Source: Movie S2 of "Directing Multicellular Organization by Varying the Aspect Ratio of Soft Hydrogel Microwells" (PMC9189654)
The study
The authors mould gelatin hydrogels of different stiffness into arrays of small wells, seed human umbilical vein endothelial cells (HUVECs) on them, and ask how stiffness, well geometry and cell density affect where the cells settle. No adhesive protein pattern is printed on the gels.

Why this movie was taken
It is the very low seeding density condition (about 6,500 cells per square cm in the text), in which cells can move independently. Top panel: stiff 35 kPa gel; bottom panel: soft 2 kPa gel. The large circles are the microwells seen from above, standardly about 80 µm wide and 25 µm deep, in a hexagonal array. The view is greyscale transmitted light with no fluorescent marker visible; no drug treatment is mentioned. The white box in the top panel is not explained. The printed clock (hours:minutes) runs from 00:30 to 20:10, about 20 min per frame over 60 frames; whether zero is the moment of seeding is not stated. Scale bar 50 µm.

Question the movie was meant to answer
Where do sparsely seeded cells move within the wells over time, and does this differ between the two stiffnesses or when cells meet?

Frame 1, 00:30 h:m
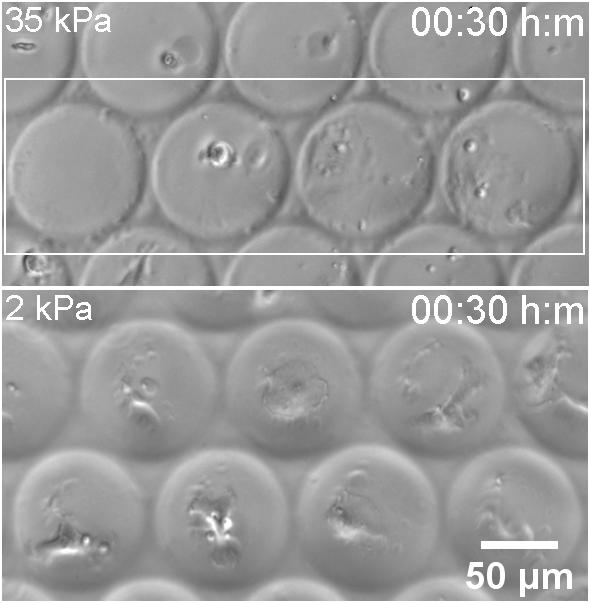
Endothelial cells normally line vessels as a flat, adherent sheet. Here sparse HUVECs sit in gelatin wells, each only about as wide as one or two spread cells. Gelatin is denatured collagen and offers integrin-binding sites everywhere, so no printed pattern tells a cell where to stay. A cell moves by pushing out an actin-driven lamellipodium, anchoring it through integrins and pulling with actomyosin. Stiff gel resists that pull and generally strengthens adhesions, while soft gel yields. Curvature is a further possible cue: wells this shallow are probably bowl-like, with a concave side and a convex rim, and stem cells, for example, migrate faster on concave than on convex spherical surfaces (PMC5323878). So the experiment asks whether cells settle on the floor, at the side or on the rim, and whether neighbours change the choice.

The cells have already attached, and many have spread, so zero on the clock is probably not the moment of seeding. On 35 kPa, one boxed well looks empty, its neighbour holds a compact, refractile cell or cluster away from the wall, and the next two contain thin, flattened material reaching the periphery. On 2 kPa, cells occupy most wells and lie largely on the floor, while two wells show only small marks that may not be cells. One cell forms a disc roughly 45 µm across with a ruffled margin, suggesting spreading in all directions without a fixed front. Others are irregular or elongated. Cell borders are faint, so counts are uncertain, and one frame cannot establish a stiffness preference.

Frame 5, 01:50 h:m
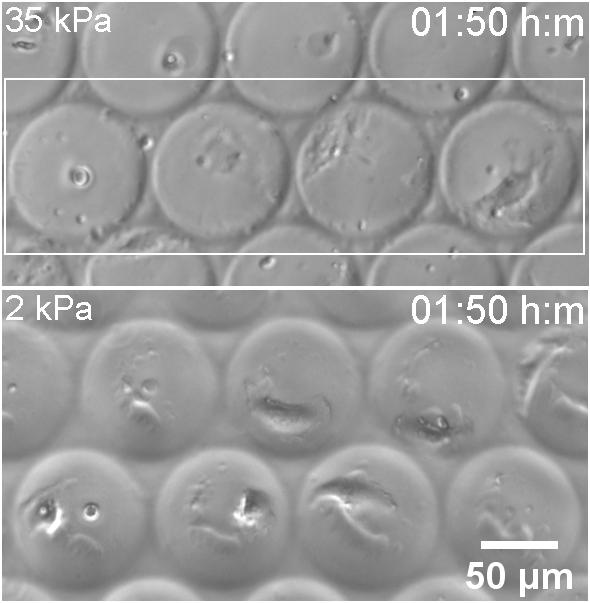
The motile HUVECs on both gels are breaking symmetry and exploring, and several now lie against the wall. On 2 kPa, the disc-shaped cell becomes a crescent, then a compact band near one side, as expected when actomyosin pulls in a rear and protrusion concentrates at a front. Its neighbour stretches a long tail toward the rim, loses it between 01:10 and 01:30, and ends at the opposite wall, so rear adhesions probably gave way. Another cell goes from the floor to the wall and then partway around it.

On 35 kPa, one cell crosses its well from one wall toward the other, and another stays at the wall, spread across a chord with a straight, probably tensed edge. The compact body flattens into a thin patch away from the wall, while a round body appears in the empty well and stays unspread.

The marks in two soft wells have not changed while every cell around them has moved, so they are probably gel creases or residue and those wells are empty. Wall contact is common, but not yet stable or clearly stiffness-dependent.

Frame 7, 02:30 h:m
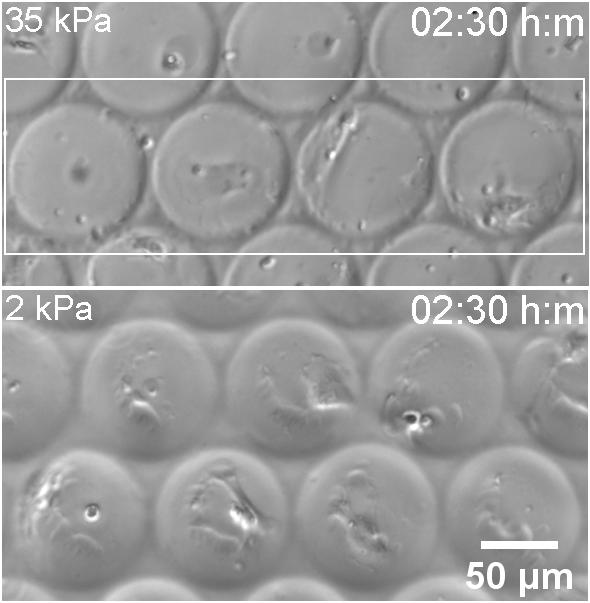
The HUVECs keep switching between spreading and contraction, so wall contact is still reversible, especially on 2 kPa. One soft-gel cell swings from the lower wall to the side, narrowing behind a sharp edge, then reopening into a thin, fan-shaped sheet, probably a lamellipodium. Another leaves the wall and lies obliquely across the floor, while a third extends along the wall. The cell in the upper row's next well shortens and becomes refractile beside the wall, more likely temporary contraction than division. Faint striations remain where the first cell lay, perhaps wrinkles in yielding gel or residue.

On 35 kPa, one cell pulls in long, thin processes and gathers at the wall; its neighbour stays there behind a smooth, probably tensed edge. A third elongates near the centre, so stiffness does not guarantee wall residence. The round body becomes a small dark spot without spreading; it may have drifted away, so I cannot call it an adherent cell.

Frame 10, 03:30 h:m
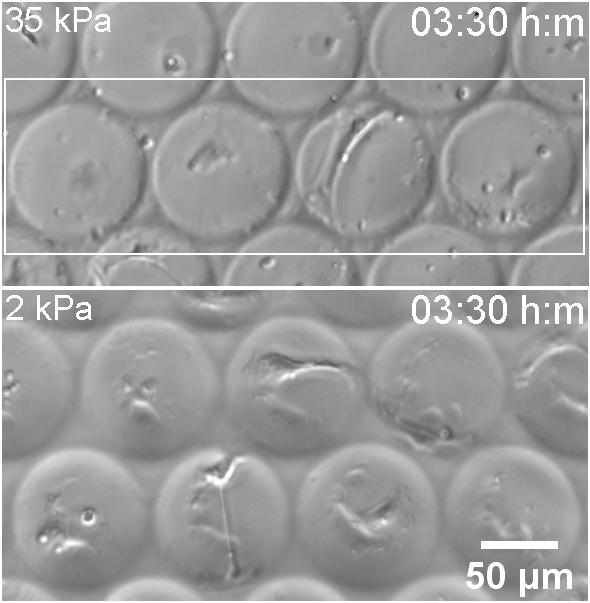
The HUVECs on 2 kPa keep migrating in stretch-and-release cycles, their rear adhesions probably holding until actomyosin pulls them free. One cell crosses toward the upper wall, trailing a thin tether to the opposite side; by 03:30 the tether is gone and the cell spans a chord behind an arched, probably tensed edge. Its lower-row neighbour gathers at one wall but still holds a roughly 60 µm tether across the well, so even soft gel supports lasting anchorage. Two others return to the floor, one after shifting toward the wall, so settling remains reversible. The refractile cell re-spreads along the rim without visible daughters, supporting contraction rather than division.

On 35 kPa, the wall-spanning cell extends its concave edge between rim contacts, while the cell in the last boxed well reaches from the wall onto the floor. Another stays off the wall, shortening and shifting. The dark spot in the first boxed well broadens into a faint patch, so it may be a slowly spreading cell rather than one that drifted away, though defocus could look similar.

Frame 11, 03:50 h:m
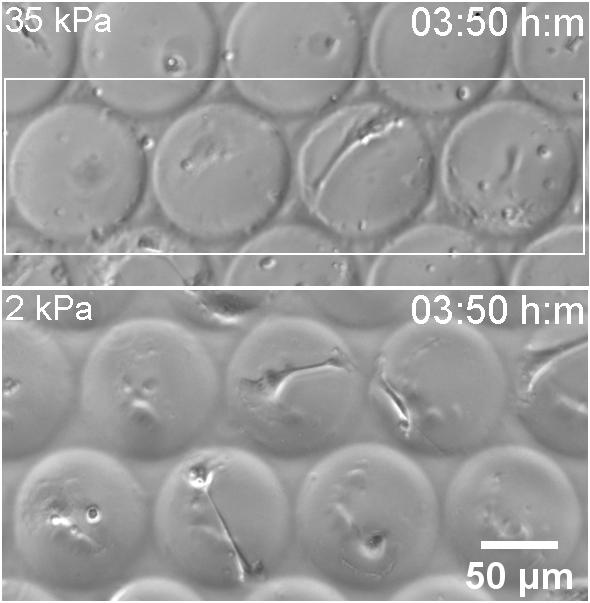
The HUVECs on 2 kPa remain under traction, drawing their bodies into thin strands between separate anchorages. The chord-spanning cell gathers at one side of its well, fanning a thin sheet onto the floor while a narrow, straightened process still holds the opposite wall. Its neighbour slides roughly a sixth of the way around the rim and becomes a compact spindle, leaving a fine strand behind, probably a retraction fibre. In the lower row, one cell draws into a small dark body nearer the wall, with a faint arc ahead that may be a new lamella.

The long tether in the lower row thickens and its far foot enlarges while the body at the opposite wall rounds up. That is not how a tail about to peel away usually looks, so the cell probably keeps live adhesions at both ends, with its bulk still at the upper wall.

On 35 kPa, the wall-spanning cell's arch straightens and one end moves along the rim as its bulk gathers at the other, so wall contacts also remodel on stiff gel.

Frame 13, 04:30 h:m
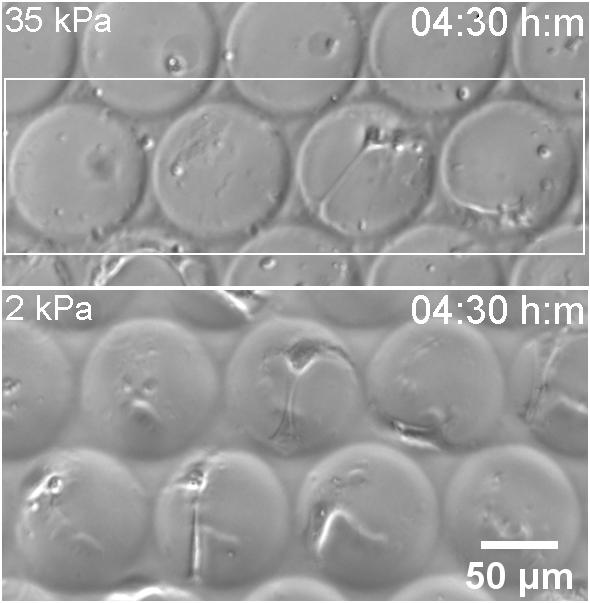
The HUVECs are consolidating at the walls on both gels, apparently by keeping contacts there and withdrawing processes from the floor. On 2 kPa, the chord-spanning cell extends its fan to the lower wall by 04:10, then gathers near the upper rim while holding a second process at the side, so its body may follow the balance of pull among three anchorages. Its neighbour drags a tail around the wall and sheds it by 04:30, and two lower-row cells move from floor to wall. A bright line lengthens beside one of them; part of it is a crease already present there, and the rest may be cell edge or gel wrinkling under traction. The tethered cell keeps its body at the upper wall while its far foot relocates along the rim.

On 35 kPa, one cell thins its arch to a thread while its body bunches at the wall. The last boxed cell loses its floor process after 04:10 and shows a smooth edge along the rim, but the second well's cell stays off the wall.

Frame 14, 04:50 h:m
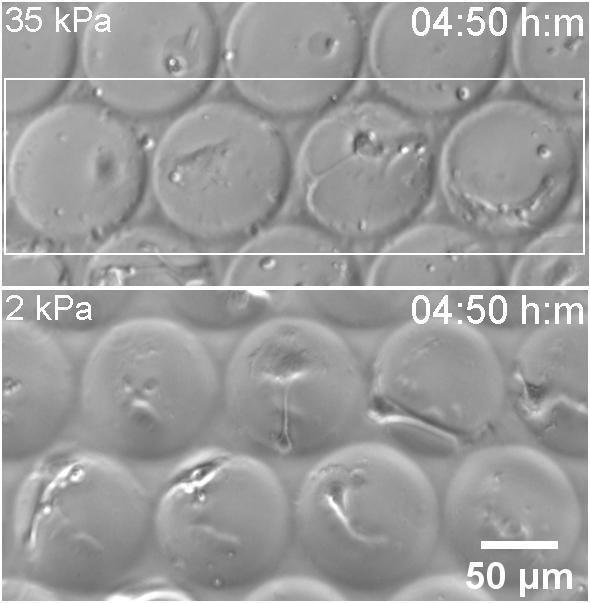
The HUVECs on 2 kPa are losing long anchorages and repolarising, though not all toward the wall. The cell with three anchorages drops its side process and flattens into a broad fan facing the upper wall, probably a lamella, with one thin tail still holding the opposite side. Its neighbour stretches from the lower wall to the side wall as a taut band about 60 µm long. In the lower row, the long-tethered cell loses its tether and lies along the upper wall, while the first cell lengthens along its rim and the third moves from the wall onto the floor. As that third cell leaves, one limb of the bright line goes with it while the other stays, so the moving limb was cell edge and the remaining one is the floor crease.

On 35 kPa, the last boxed cell spreads into a crescent following the wall. Its neighbour rounds up while its thread's foot shifts along the rim. Wall alignment therefore occurs on both gels, without a clear stiffness difference yet.

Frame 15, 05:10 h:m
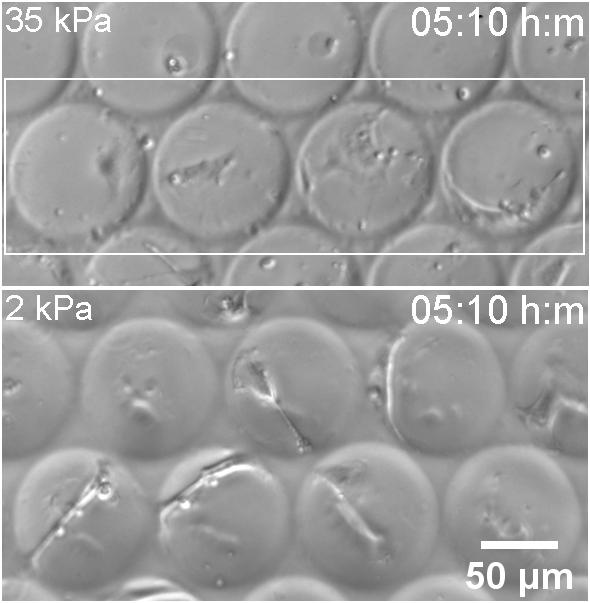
The HUVECs on 2 kPa are putting long free edges under tension, and the soft gel still supports anchorages a whole well apart. In the lower row, the first cell's edge leaves the rim and becomes a straight chord about 80 µm long, with faint material behind it that suggests a lamella spread toward the wall. The second lengthens along the upper wall, and the third straightens its bent body into a strap while its fan reaches the wall. In the upper row, the fan-bearing cell turns toward the side wall and keeps its tail, drawn into a taut Y. Its neighbour gives up the band's far anchorage and lies along the side wall behind a smooth arc, so release on one side probably let actomyosin swing it there.

On 35 kPa, the rounded cell loses its thread and re-flattens into a thin, granular sheet, so its rounding was transient. The crescent cell keeps the wall, its neighbour two wells away stays central, and the first well's patch extends faintly toward the wall, favouring a spreading cell.

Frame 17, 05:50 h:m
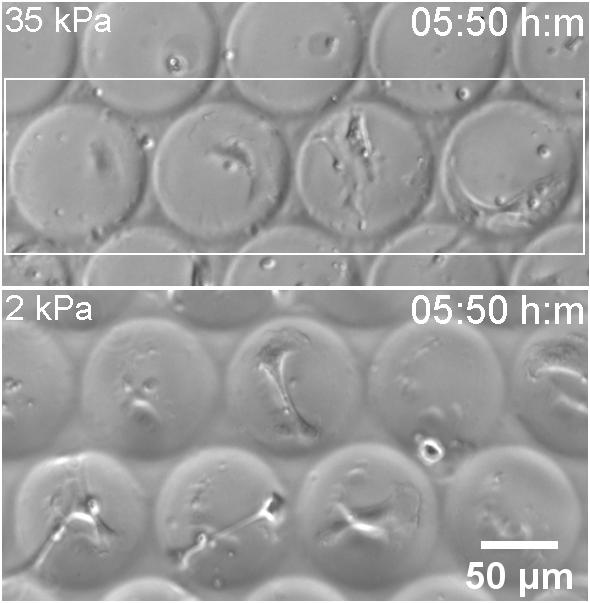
The HUVECs on 2 kPa are changing anchorages faster than they settle. The fan-bearing cell loses its taut tail by 05:30 and compacts near the side wall. By 05:50 it has spread a new lamella toward the upper wall and put a process back across the well, so rear release can be followed by renewed bipolar spreading within about 20 min. Its neighbour slides down the wall and then disappears from the well floor as a round, refractile body, roughly 20 µm across, appears on the rim just below. This is probably the same cell rounding up; one frame cannot say whether it is contracting briefly, detaching or preparing to divide.

In the lower row, the first cell bends its chord into a peak and now holds a tail over the rim, the second swings from the upper wall to a cross-well strand, and the third trades its strap for a thin lamella reaching the opposite wall.

On 35 kPa, the crescent cell keeps the wall while thickening. Its neighbour's sheet contracts into bands, and the central cell flattens, then curves without settling at the wall. The first well's patch shrinks back, so its extension was not sustained.

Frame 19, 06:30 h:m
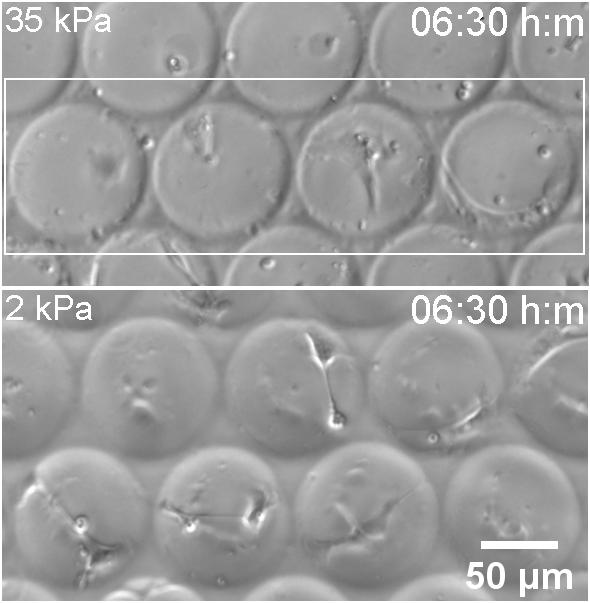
The HUVECs on 2 kPa recover quickly from rounding and keep turning broad sheets into strands under tension. The refractile body on the rim is gone by 06:10, and a flattened cell lies along the lower wall of the same well, moving toward its side by 06:30 behind a taut edge. If this is the same cell, as seems likely, it rounded only briefly without detaching, and with no clear pair of daughters the rounding looks like contraction rather than division. The fan-bearing cell narrows into a triangular head and slides around the rim, while the foot of its strand draws up into a knob, perhaps adhesions starting to yield. In the lower row, the first cell loses its over-rim tail and stretches across the well, the second keeps its thinning strand, and the third retracts its lamella to a filament.

On 35 kPa, the central cell compacts and reaches the upper wall. The crescent cell thins and extends farther around its wall, while its neighbour's bands gather near the centre. Wall-following is thus most persistent in one stiff well, but not universal.

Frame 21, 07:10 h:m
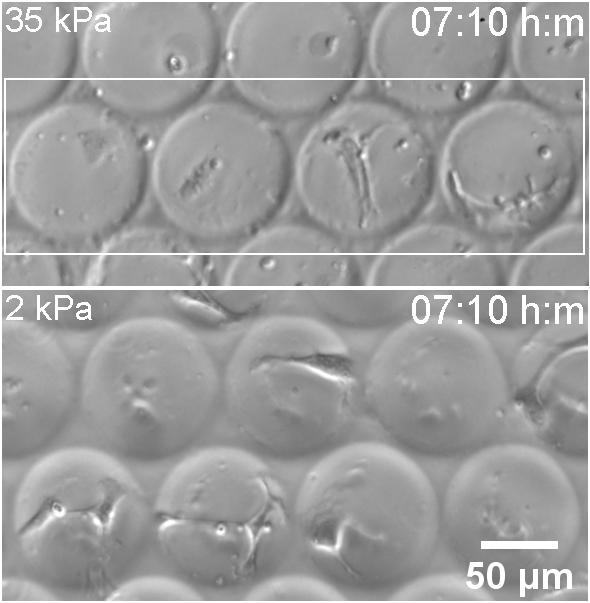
The HUVECs on both gels remain in search mode, trading wall contacts for cross-well tension within 20-40 min. On 2 kPa, the fan-bearing cell loses its knobbed strand by 06:50, as expected if those adhesions yielded, then sends a new process away from the side wall across the well. Its neighbour stretches into a taut band, then vacates the well by 07:10. A dark body appears on the ridge beside the next well, so it may have crossed, but that could be the next well's resident cell. In the lower row, the first cell swings its anchorages onto a new chord, the second keeps its strand while branching, and the third drops its filament, spreads, then compacts near the wall with a thin tail.

On 35 kPa, the central cell leaves the wall for the floor, and its neighbour draws into a wall-to-wall strand. The crescent cell stays at the wall but roughens, with short inward processes. The first well's patch shifts and gains sharp corners, strengthening its identification as a migrating cell.

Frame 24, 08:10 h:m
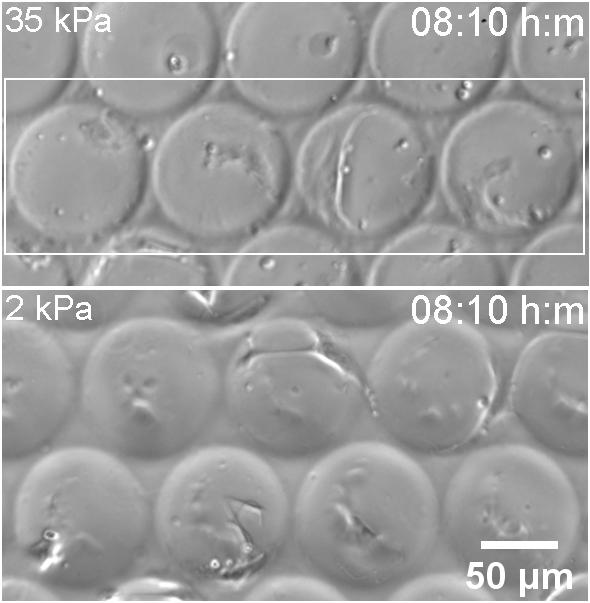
The HUVECs on both gels are re-spreading in new directions, and on 2 kPa two neighbours reach toward the same ridge. In the lower row there, the first cell gathers low in its well and by 07:50 extends a process to the ridge, its visible tip within about 15-20 µm of the knobbed far anchor of the second cell's strand. By 08:10 both have withdrawn: the first is compact and refractile at the opposite lower side, and the second lies at the lower wall with angular floor processes. No contact is seen, and both were already retracting long processes, so ordinary rear release explains this at least as well as contact inhibition of locomotion; an unseen touch between frames cannot be excluded. The third moves from wall to floor. In the upper row, the fan-bearing cell shifts up its well, tail on the ridge, and the ridge cell extends an edge along the vacated well, so ridges are no barrier.

On 35 kPa, the strand-forming cell flattens against the wall behind a smooth, probably tensed chord, and the first well's cell nears its wall. The central cell fans wallward, while the crescent cell spreads inward, weakening persistent wall-following.

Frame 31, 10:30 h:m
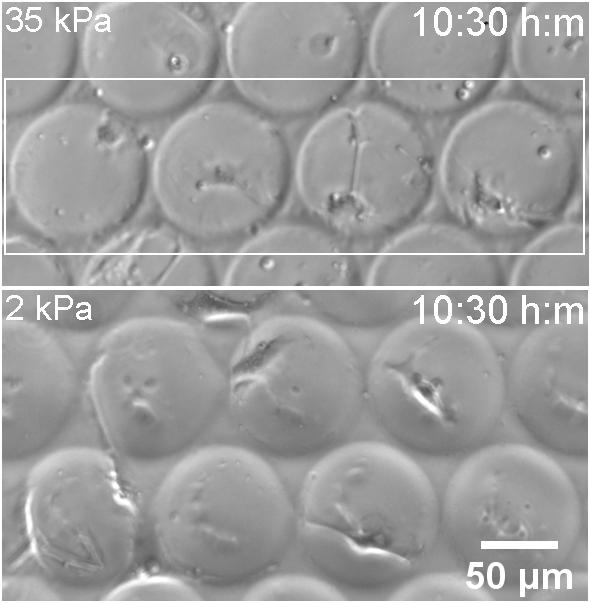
The HUVECs on 2 kPa are crossing between wells, and soft gel appears to deform under their pull. In the lower row, the first cell re-spreads and travels about halfway around its wall by 09:50, then extends over the ridge along the rim of the well above. Both rims look straightened by 10:30, probably from traction, though overlying cell edges could mimic this; fine folds also appear on the lower well's floor, as yielding gel would show. Meanwhile the second cell leaves its well, and a cell, perhaps the second or one from the well below, occupies the lower part of the first's until about 10:10. The fan-bearing cell shares its upper rim at 08:30 with a process from the well above, follows that rim as a long arc, then gathers at the side wall, whereas the ridge cell drops onto a well floor between 10:10 and 10:30. The third stretches into a chord.

On 35 kPa, the chord-bearing cell collapses after 09:10 into a wall-anchored body with a thread across the well. The central cell wanders but stays off the wall, and the first well's cell compacts at its wall. The crescent cell withdraws its inward sheet, lies along the wall again by 08:30 and then thickens there.

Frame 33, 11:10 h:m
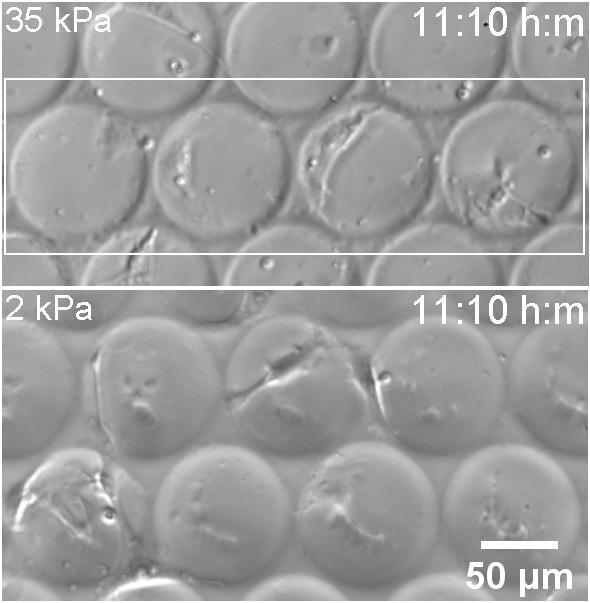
The HUVECs on 35 kPa are re-spreading toward walls, while those on 2 kPa still pull across wells and ridges. On stiff gel, the thread-bearing cell brings its body off the lower wall by 10:50, then spreads along the side wall as a crescent with a smooth, probably tensed edge between rim anchors. The formerly central cell drops its tail, compacts and elongates alongside its wall; the first well's cell flattens at the wall. The last cell extends inward, so wall-following remains incomplete. Above the box, a fine process crosses a ridge, so stiff-gel cells can also bridge wells.

On 2 kPa, the ridge cell gathers at the wall with a tail, then loses it and returns to the ridge. The adjacent fan-bearing cell stretches from wall to rim; the two come close, but contact is unproven. The lower third cell releases one anchor and fans against its wall. At the upper-left well, a strand now stands apart from a rounder rim, so the straight line there is at least partly the cell's own edge, although elastic recoil of the gel may contribute.

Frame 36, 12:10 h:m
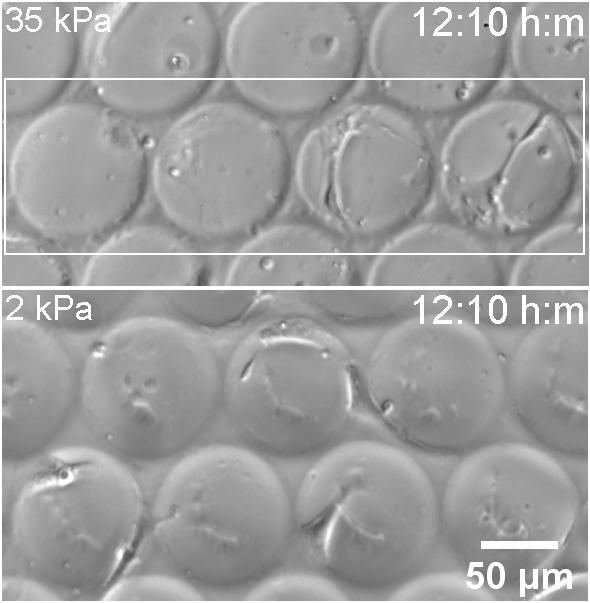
The HUVECs are moving toward walls and between wells on both gels, but wall contact remains reversible. On 2 kPa, the fan-bearing cell's oblique band lifts toward the upper wall, then spreads by 11:50 into a crescent with a concave, probably tensed edge; by 12:10 one small foot still trails. The ridge cell bends the same well's side rim, then extends along the neighbouring well's rim. The two come very close, one just inside the rim and one just outside it, though touching remains unproven. The lower-left cells separate: one compacts at the upper wall, another stretches down the ridge with a process into the next well. The upper-left strand is released by 11:50, and most lower-left floor folds disappear, consistent with unloaded gel or departing cell edges.

On 35 kPa, the crescent-shaped cell in the third boxed well pulls away from the side wall into a strap, still anchored above and below. The last boxed cell reaches across its floor by 11:50, then thickens into a cross-well band, while the second well's cell thins near its wall.

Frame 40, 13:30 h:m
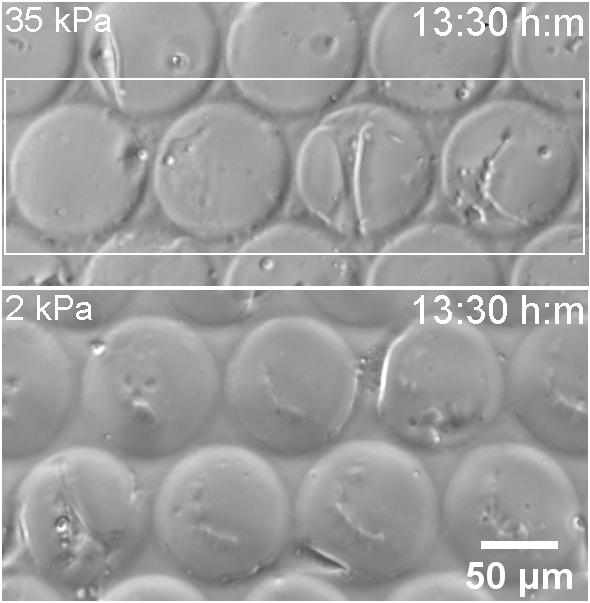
The HUVECs on 2 kPa are leaving their wells, while the boxed cells on 35 kPa mostly remodel in place. The fan-bearing soft-gel cell slides along its upper rim and by 12:30 has moved its body out onto the ridge, just as its end meets or nearly meets the end of the ridge cell. It then stays on the ridge and by 13:30 spans it with a smooth edge along the next well. The ridge cell meanwhile drops onto that well's floor. They separate, but the second keeps following the first, so meeting a neighbour here goes together with leaving the well for the edge rather than with simple repulsion; one pair cannot show that contact is the cause. The vacated well's rim, pulled in by roughly 5 µm beside the cell at 12:50, rounds up again after it leaves, strengthening the case for elastic gel deformation by traction. The lower third cell also withdraws to the rim and ridge, leaving its floor line behind, probably crease or residue. The lower-left cell instead crosses from wall to floor and spreads.

On 35 kPa, the strap straightens but keeps both anchors, probably under sustained tension. The last cell releases its upper foot and gathers low in its well, and the first well's cell stays compact beside the wall.

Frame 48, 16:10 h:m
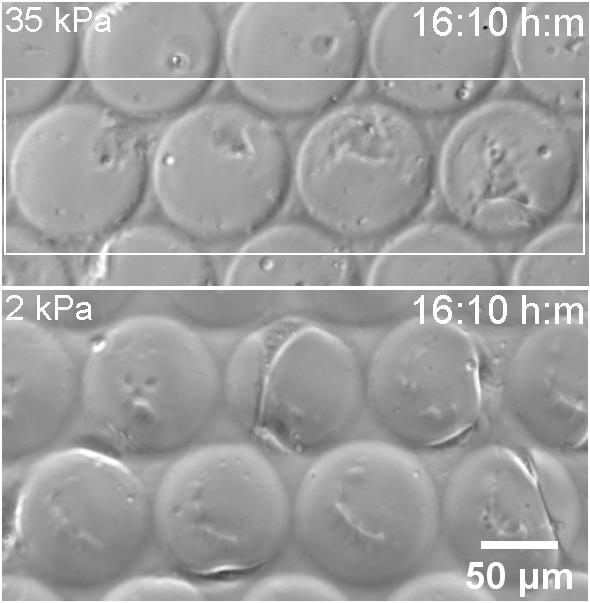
HUVECs divide on both gels. On 2 kPa, the fan-bearing cell first crosses to the ridge above the lower third well and drapes along that rim, pulling it in by up to about 7 µm. By 14:50 it has rounded into a small, refractile sphere, as integrin adhesions are normally dismantled at mitotic entry (PMC9106588), and at 15:10 it is a dumbbell, in cytokinesis. Already at 15:30 the likely daughters have spread in opposite directions, one toward each upper well. The rim springs back once the mother rounds, strong evidence that traction deforms soft gel elastically. A third cell lining the left well then spreads inward as a strap, its foot close to one daughter; the former ridge cell hugs the right well's far rim.

On 35 kPa, a cell elongated along the side of a well above the box rounds up by 13:50, is a doublet at 14:10 and re-spreads by 14:50, all inside its well, so stiff gel supports division too. In the box, the strap loses its lower anchor between 15:10 and 15:50 and relaxes into a broad sheet by the upper wall. The second well's cell circles low across the floor and up the other side, while the first and last cells flatten inward.

